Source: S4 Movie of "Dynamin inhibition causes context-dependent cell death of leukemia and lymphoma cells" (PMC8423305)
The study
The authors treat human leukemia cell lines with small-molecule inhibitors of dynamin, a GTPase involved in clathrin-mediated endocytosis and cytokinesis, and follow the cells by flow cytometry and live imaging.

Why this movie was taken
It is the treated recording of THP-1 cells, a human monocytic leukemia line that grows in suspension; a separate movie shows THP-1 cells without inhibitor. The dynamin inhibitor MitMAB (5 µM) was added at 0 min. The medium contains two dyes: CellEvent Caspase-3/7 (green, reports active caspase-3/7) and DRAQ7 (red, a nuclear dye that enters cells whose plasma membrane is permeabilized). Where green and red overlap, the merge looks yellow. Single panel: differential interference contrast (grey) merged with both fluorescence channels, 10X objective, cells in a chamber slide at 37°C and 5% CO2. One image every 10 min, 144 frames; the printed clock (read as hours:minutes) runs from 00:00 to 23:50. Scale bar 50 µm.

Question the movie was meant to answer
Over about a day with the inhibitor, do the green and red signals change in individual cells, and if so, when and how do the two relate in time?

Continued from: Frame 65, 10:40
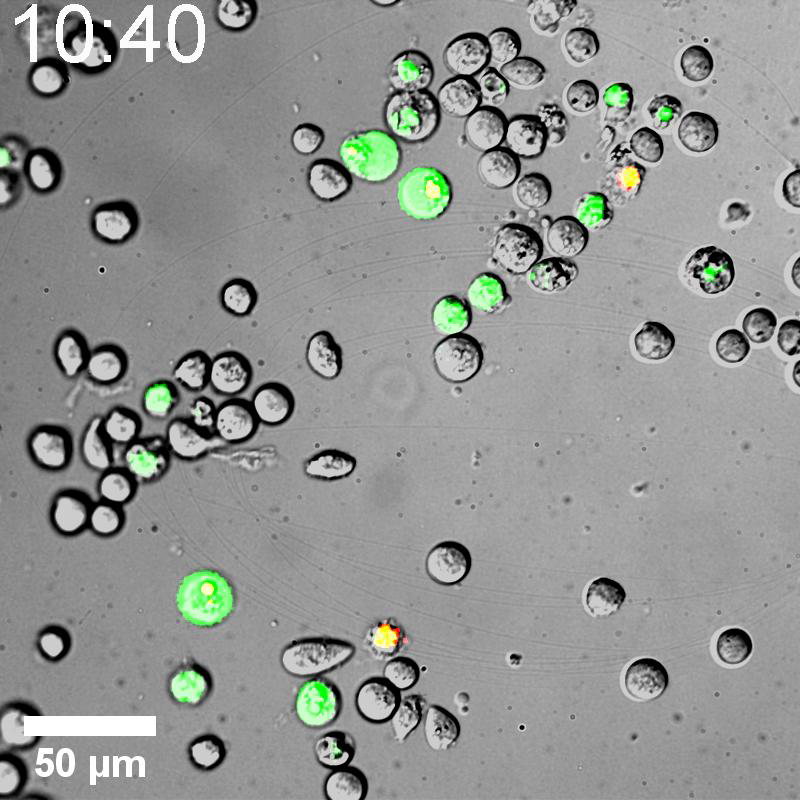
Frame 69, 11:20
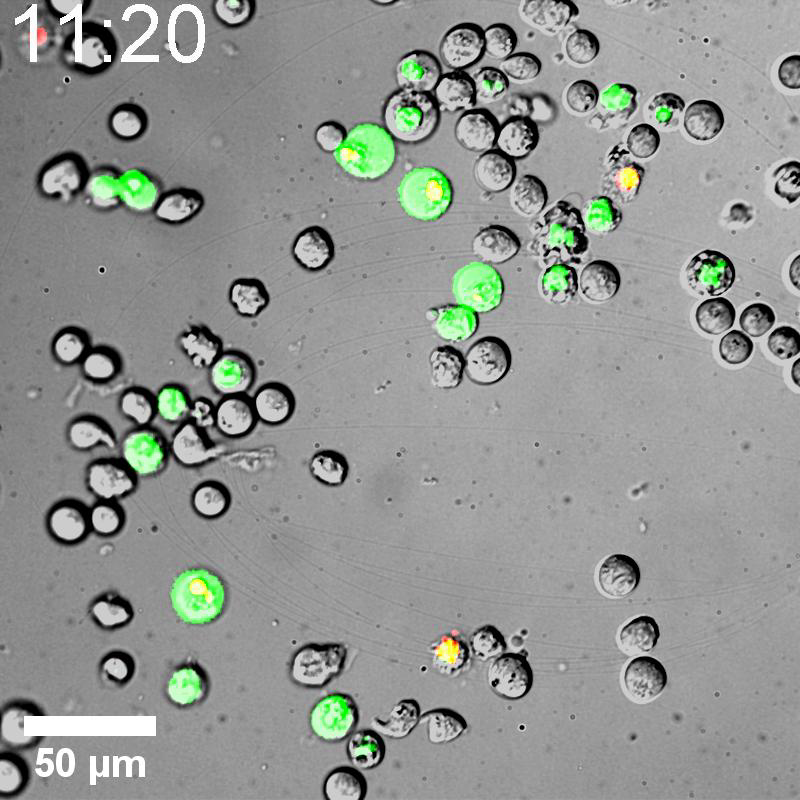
Caspase-3/7 activation reaches more THP-1 cells, again after their cortex deforms. The big cell in the large cluster's lower part, probably the waisted one that rounded up and lobed earlier, sprays out a fringe of blebs from 10:50, gains CellEvent specks by 11:10, then draws in around a bright core by 11:20. Its rounding was therefore not recovery. If the waist was a failed division, death would fit MitMAB-treated HeLa cells, which die after cytokinesis fails [PMC3142233], but nuclei are unresolved here. A mid-left cell bursts into blebs at 10:30, is round again by 10:40 and shows CellEvent specks at 10:50 that grow into a core. Its neighbour deforms, smooths and deforms again without CellEvent, so contraction does not time activation by itself.

Two other positive cells swell as CellEvent spreads through them, one below the large cluster and one at mid-left. The former shows a possible trace of DRAQ7 by 11:20, too weak to call rupture. The swollen cell permeable since 09:50 still retains CellEvent after 90 minutes, so leakage through its membrane is probably limited.

Under the clock, a pale cell gains DRAQ7 by 11:00 without visible CellEvent. It may have died without caspase activation or already lost that signal; its history is obscured.

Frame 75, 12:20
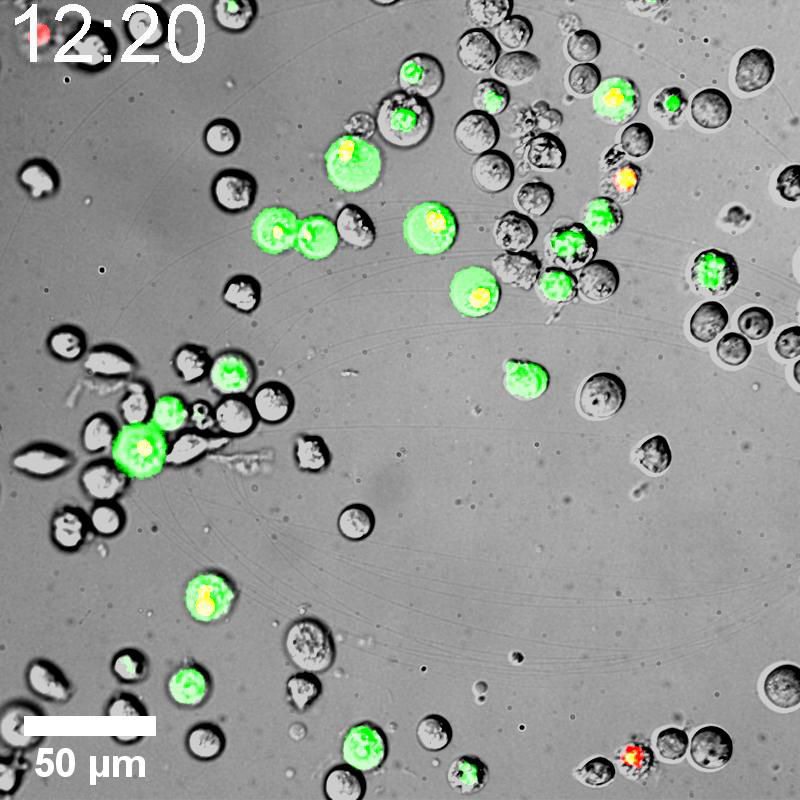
More THP-1 cells pass from caspase-3/7 activation to membrane failure, so permeabilization is now catching up with the earlier wave of activation. The cell below the large cluster builds its doubtful DRAQ7 trace into a clear core from 11:30, so that trace was an early leak. The swollen mid-left cell enlarges until about 12:00 and gains overlap at 12:10. A cell in the upper right of the cluster spreads its CellEvent by 11:40, then shows DRAQ7 at 11:50 and more at 12:00. Two touching cells in the drifting group also enlarge, and both show small DRAQ7 spots at 12:20.

Several CellEvent-positive cells with compact cores still exclude DRAQ7, so spread of the signal through a swollen body predicts leakage better than activation alone. The lower-left permeable cell now shrinks and turns patchy, probably losing contents.

Activation continues in a small lower-left cell, faintly positive by 12:00. At lower centre, a large unlabelled cell bulges at one end, draws out a thread carrying bead-like bodies by 11:50 to 12:00, then rounds off. It resembles beaded apoptopodia of dying THP-1 cells [PMC4490561], although CellEvent is not yet visible.

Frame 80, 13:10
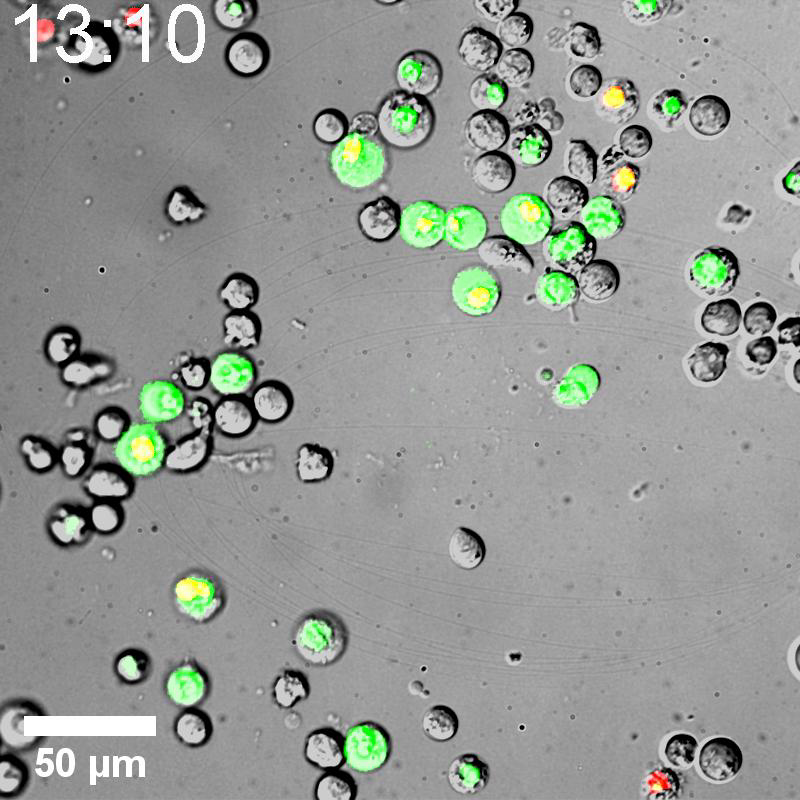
One permeabilized THP-1 cell now loses its soluble contents within about half an hour. The swollen cell at the upper right of the large cluster, permeable since 11:50, holds diffuse CellEvent until 12:20, fades from 12:30 and is a pale ghost around a double-positive core by 12:50. Small leaks probably admit DRAQ7 first, and a larger membrane failure then releases the mobile signal. Other swollen double-positive cells, including the touching pair, keep theirs, so the delay varies widely.

Caspase-3/7 activation continues. A strongly deformed cell in the cluster gains CellEvent specks at 12:40 and a core by 12:50; a knobbly cell below the mid-left group turns faintly positive by 13:00. The large lower-centre cell that drew out a beaded thread is now round and smooth, with CellEvent specks from 12:30 and a brightening core, so strong membrane remodelling preceded its visible activation too.

The CellEvent-positive cell below the cluster extends fine threads and pinches off a small positive body by 12:40, consistent with an apoptotic body. A positive mid-left cell swells but still excludes DRAQ7. A second DRAQ7-positive, CellEvent-negative cell appears under the clock at 13:00, its history obscured.

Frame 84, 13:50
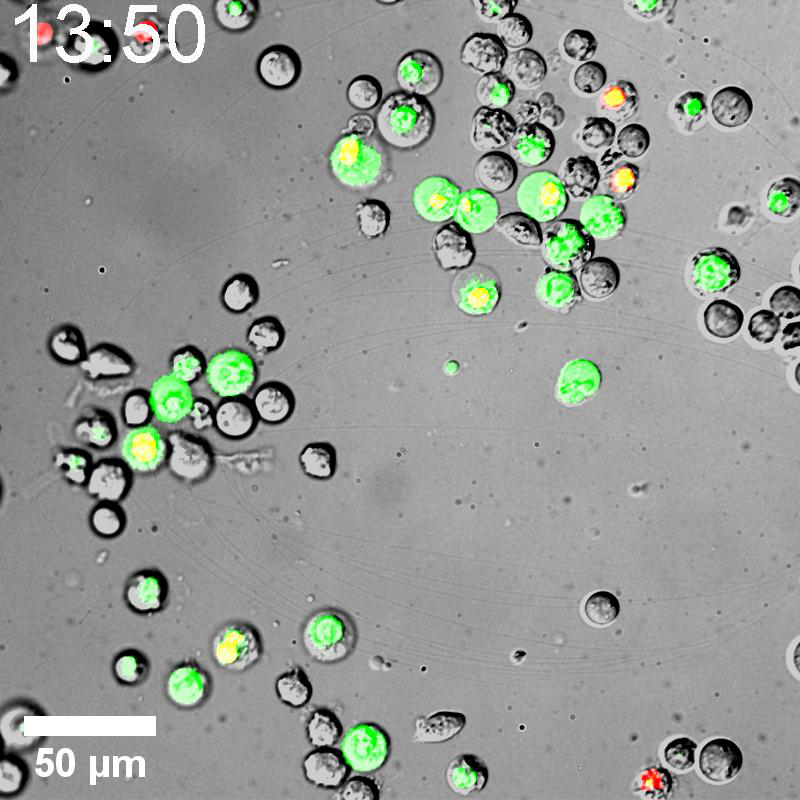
Caspase-3/7 activation now sweeps through three neighbouring THP-1 cells at mid-left, each deformed beforehand. The small knobbly cell between the positive cells turns faintly positive at 13:20 and strengthens. A lobed cell farther left gains a CellEvent speck at 13:30, and the lobed cell beside it does so by 13:50. Their closeness could reflect local signals, but chance is as likely while activation is so widespread. The faintly positive cell below them breaks from its neighbour by 13:30 with its core still CellEvent-positive.

The permeable cell below the large cluster loses CellEvent from its periphery between 13:30 and 13:50, keeping it around the double-positive core. This second such loss comes about two hours after its first clear DRAQ7 signal and looks more gradual than the earlier emptying. The touching pair still retains diffuse signal.

The pinched-off body drifts away CellEvent-positive and DRAQ7-negative, which supports an apoptotic body with a sealed membrane; its parent swells into a smoother oval, also without DRAQ7.

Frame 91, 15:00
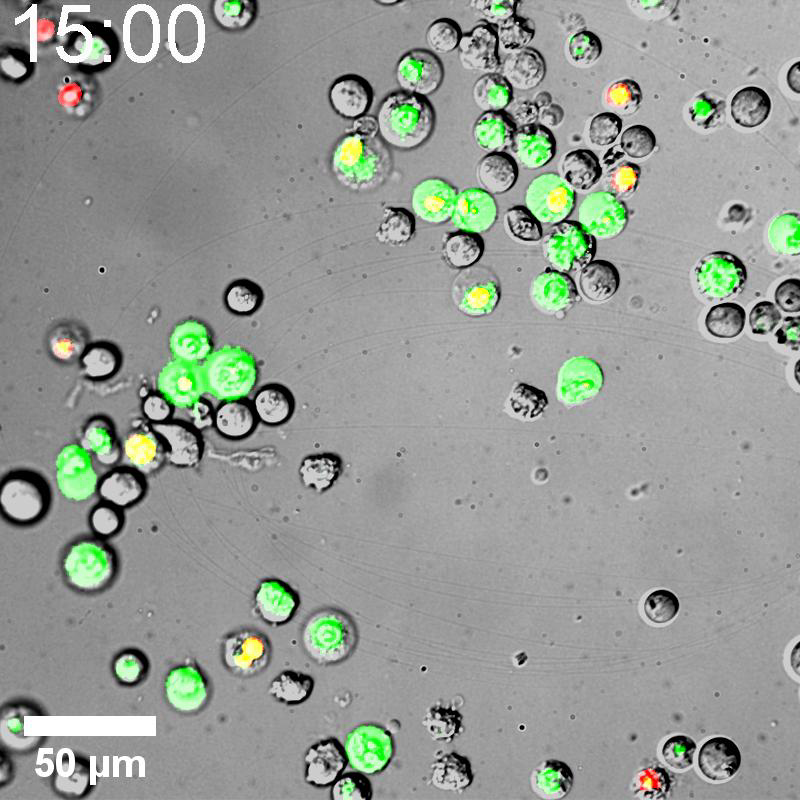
One THP-1 cell now runs from no signal to a permeable ghost in about 40 minutes, far faster than the others. At the upper left of the mid-left group, it is round and unlabelled at 14:20, filled with CellEvent at 14:30, swollen at 14:40, gains DRAQ7 at 14:50 as its CellEvent recedes, and is pale around a small DRAQ7-rich core by 15:00. Its order is still CellEvent first, so a DRAQ7-only cell, like the pale one drifting clear of the clock, could have had a brief, missed CellEvent phase. Direct membrane damage remains possible.

The opposite extreme is the cell that activated first, at 05:10. Now swollen, it shows its first DRAQ7 trace only at 14:30 and a clear spot by 15:00, more than nine hours later.

Nearby in the mid-left group, the small lobed cell swells and fills with CellEvent by 14:20 without DRAQ7, while the swollen central cell gains DRAQ7 from 14:10 to 14:30. Its permeable neighbour and the one at the large cluster's left edge lose peripheral CellEvent. The drifting apoptotic body loses CellEvent by 15:00 without gaining DRAQ7; it probably leaked mobile dye and holds little DNA.

A previously knobbly upper-cluster cell turns positive, while several strongly blebbed cells stay unlabelled.

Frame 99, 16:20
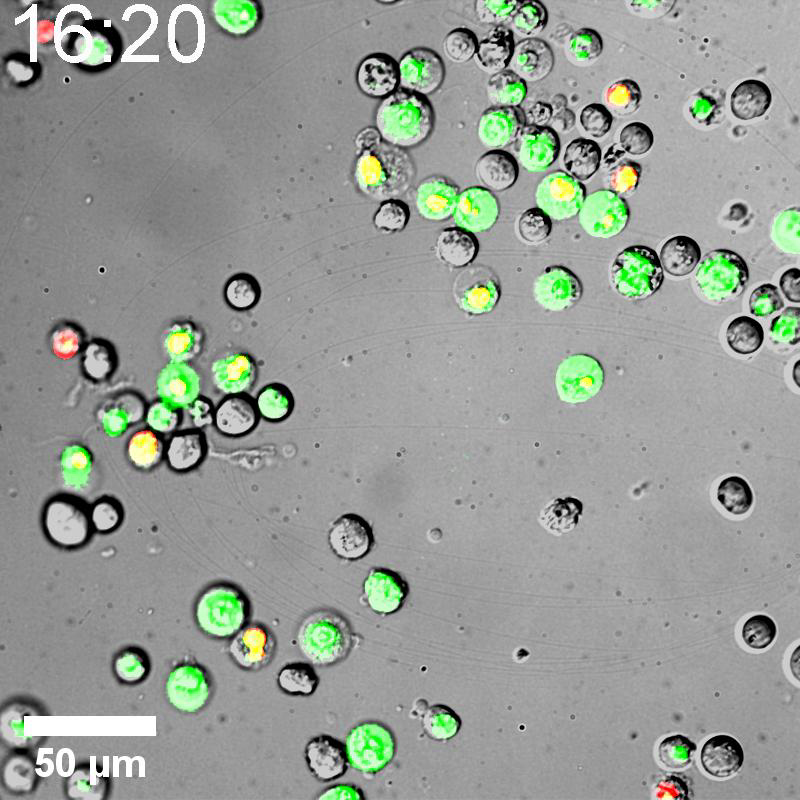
Membrane failure now follows caspase activation through the mid-left THP-1 cells, again at different speeds. The upper swollen cell gains DRAQ7 by 15:30, then loses peripheral CellEvent from about 15:50. Its large right neighbour gains DRAQ7 at about the same time but keeps CellEvent throughout its body until 16:10; by 16:20 it has collapsed to a patchy double-positive core. Their touching partner, permeable since about 14:20, still retains diffuse signal, so a small leak probably admits DRAQ7 well before larger failure releases soluble contents. The fast-dying cell's core becomes almost purely DRAQ7-positive, confirming how quickly its CellEvent history disappears.

The swollen parent of the earlier apoptotic body, with a DRAQ7 trace at 14:50, builds it into a clear core by 15:30.

Two small cells under the trio deform before CellEvent appears, one at about 15:40 and the other by 15:50; the second rounds up as its signal brightens. A blebbed cell at lower centre activates too. An upper-cluster cell blebs strongly from 15:20 and re-rounds by 16:00, still unlabelled at 16:10, so its fate remains open. A lobed cell leaves the mid-left group and smooths without CellEvent.

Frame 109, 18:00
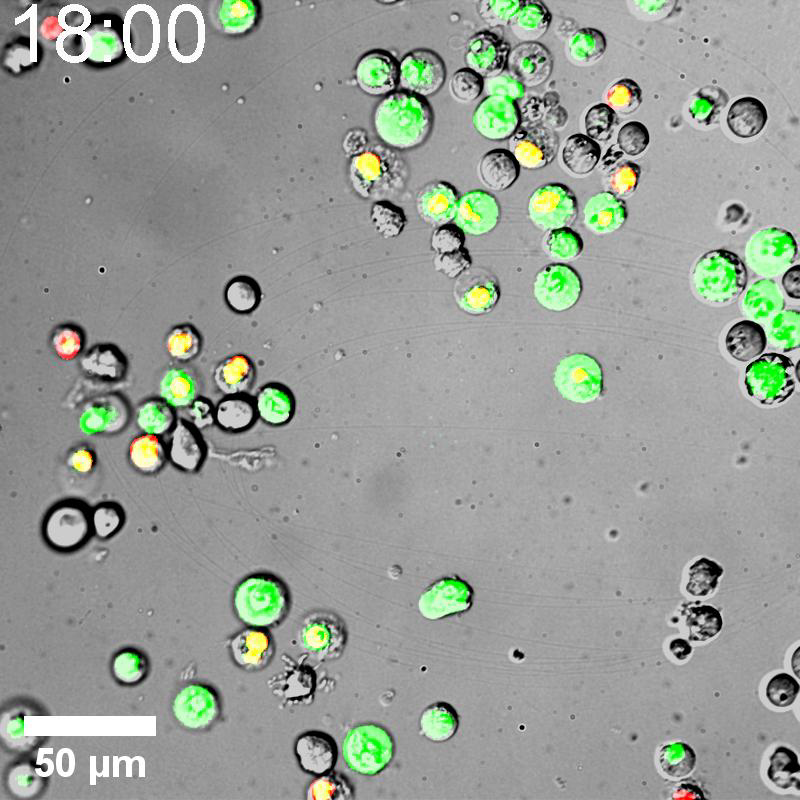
The swollen phase between caspase activation and collapse proves brief in one THP-1 cell inside the large cluster. Compact and CellEvent-positive at 16:50, it has swollen with a trace of DRAQ7 by 17:00, turns patchy by 17:30, and is a pale ghost around a double-positive core by 17:40. Swelling probably turns a small leak into a large membrane failure within about 40 minutes. The large lower-centre cell shows a DRAQ7 trace from 17:30 and loses peripheral CellEvent between 17:40 and 18:00 as its DRAQ7 core grows. By contrast, the isolated permeable cell below the cluster still keeps diffuse CellEvent, so leak size probably differs between cells.

Activation continues after deformation. The upper-cluster cell that blebbed and re-rounded is CellEvent-positive by 16:30, so rounding up again was not an escape. A neighbour that was blebbing up to 16:30 turns positive at 17:00. A round cell below the cluster deforms at 16:30, gains CellEvent specks at 17:00 and fills by 18:00. A lower-centre cell that looked rounded at 17:40 throws out branching processes by 18:00, still unlabelled.

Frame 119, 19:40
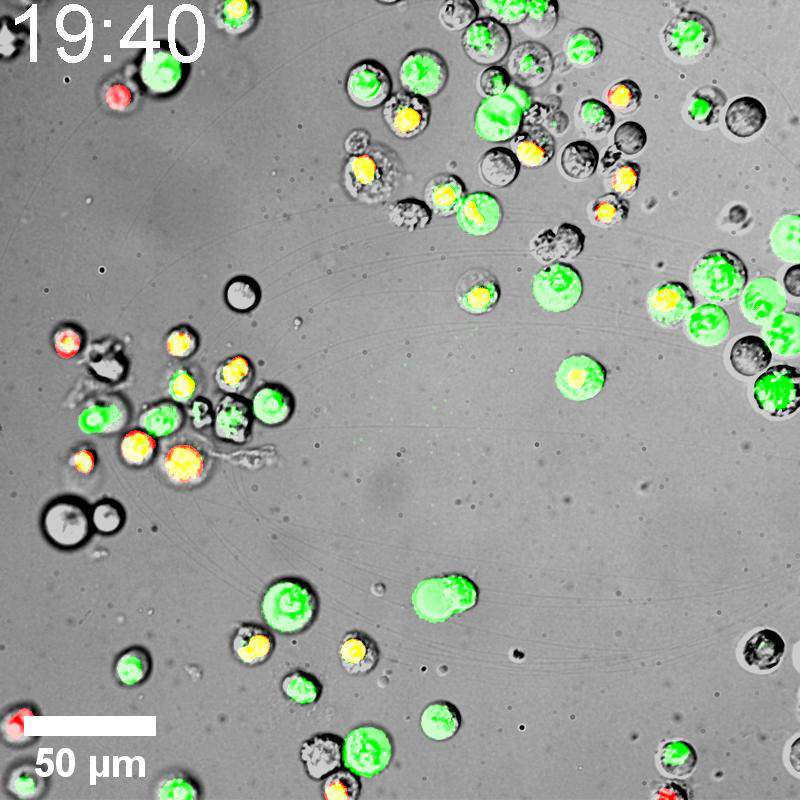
A spindle-shaped THP-1 cell in the mid-left group repeats the fast death route. It rounds up by 18:10 and is still unlabelled at 18:30. CellEvent fills its swollen body at 18:40, but by 18:50 the periphery is already pale with the signal held in a large core, and DRAQ7 enters that core only at 19:00. In this cell soluble signal is lost before DRAQ7 becomes detectable, so a small leak need not come first, or its leaky phase fell between images. A spindle shape did not mean lasting viability, and the two transitions can be 20 minutes apart.

Elsewhere, long-activated cells empty abruptly. The big swollen cell at the large cluster's left gains DRAQ7 as its diffuse CellEvent disappears by 18:20, and the cell that activated first, permeable since about 14:30, collapses at the cluster's lower right by then. A cell in the right group gains a DRAQ7 spot by 18:50 but keeps diffuse CellEvent through 19:20, probably a smaller leak.

Activation continues. The branching lower-centre cell retracts its processes by 18:20 and brightens with CellEvent by 18:50. A smooth mid-left cell is knobbly by 19:00 and positive at 19:10. Some round cells remain unlabelled.

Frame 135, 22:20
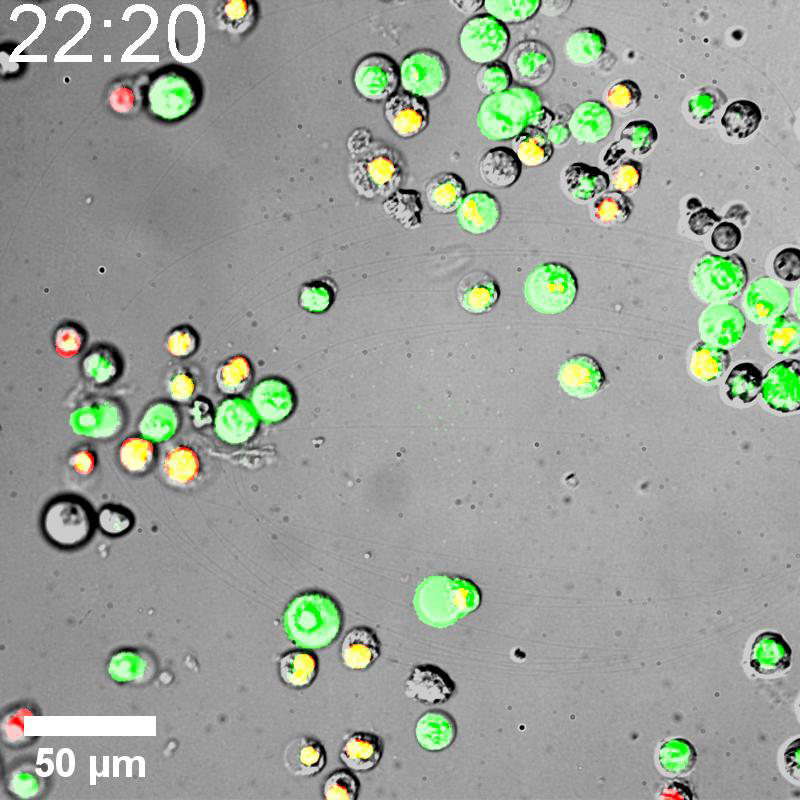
More THP-1 cells that had already activated now lose their membranes, while few unlabelled ones are left. At lower centre, a compact CellEvent-positive cell swells by 20:10, gains a DRAQ7 core from 20:30 and is a pale ghost by 21:30. Its large, already swollen neighbour turns patchy with DRAQ7 by 20:50, again joining swelling to membrane failure. The waisted cell gains DRAQ7 only at its lobed end, from about 20:10, probably where chromatin lies, yet keeps diffuse CellEvent at 22:20, as expected of a small leak. An isolated swollen cell below the large cluster does the same: DRAQ7 specks appear around 20:20 to 21:00 and its CellEvent is undiminished at 22:20.

Swelling still sets no fixed deadline: the knobbly mid-left cell swells by about 20:30, and the big lower-left cell was already swollen at 19:40; both exclude DRAQ7 at 22:20.

Late survivors also activate. The isolated smooth cell above the mid-left group sheds small blebs at 20:50 and turns CellEvent-positive at 21:00; an upper-cluster cell becomes spiky by 21:30 and is positive by 21:50. One knobbly lower-centre cell remains unlabelled throughout.

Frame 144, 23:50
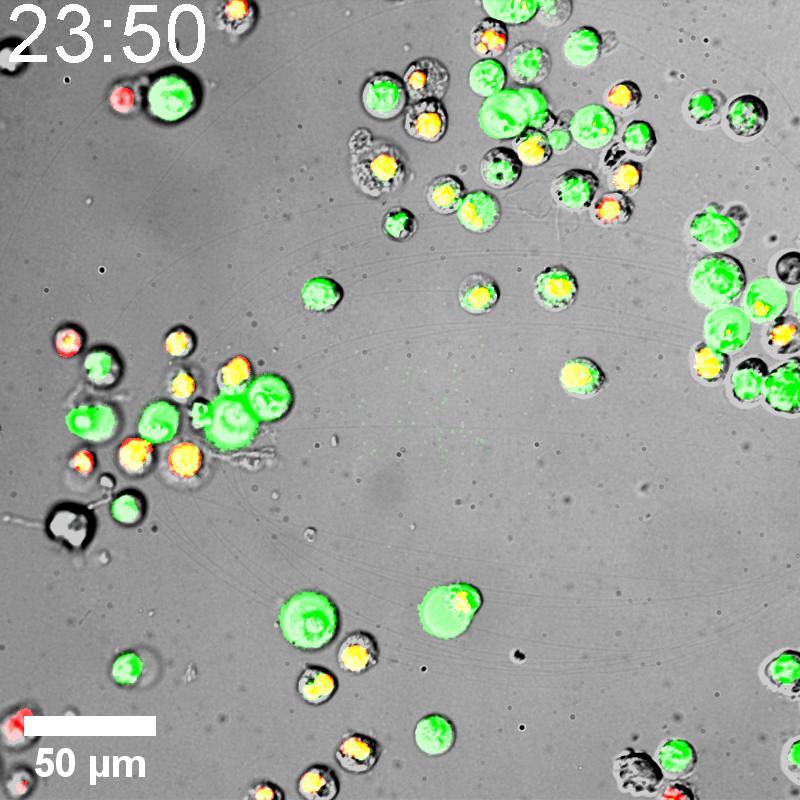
Nearly all THP-1 cells in view are committed or already permeable as the recording ends: about four of some seventy remain unlabelled, and roughly half carry DRAQ7. In the upper cluster, a smooth cell blebs at 22:40, re-rounds by 22:50, then gains CellEvent at 23:00. A spiky neighbour becomes positive by 23:20. At right, a smooth cell touching a bleb-shedding body turns positive from 22:50 to 23:00, and the pair looks like one swollen, filled body by 23:50.

Membranes keep failing too. A swollen cell in the upper cluster has a clear DRAQ7 core at 22:30 and is a ghost by 22:40. The isolated cell below the cluster, permeable since about 21:00, shrinks and loses peripheral CellEvent from 23:10. Its older neighbour, leaking since about 15:00, still keeps a thinning CellEvent rim, so a leaky cell can empty slowly. The big lower-left cell still excludes DRAQ7.

One large round cell throws out long, thin processes at 23:50, and the drifting knobbly cell remains unlabelled, so some fates stay open.

In the cells followed through both transitions, CellEvent comes first, with DRAQ7 20 minutes to nine hours later. The untreated THP-1 recording shows only about six labelled cells by now, so most of this death accompanies MitMAB; whether dynamin is the target is not shown.

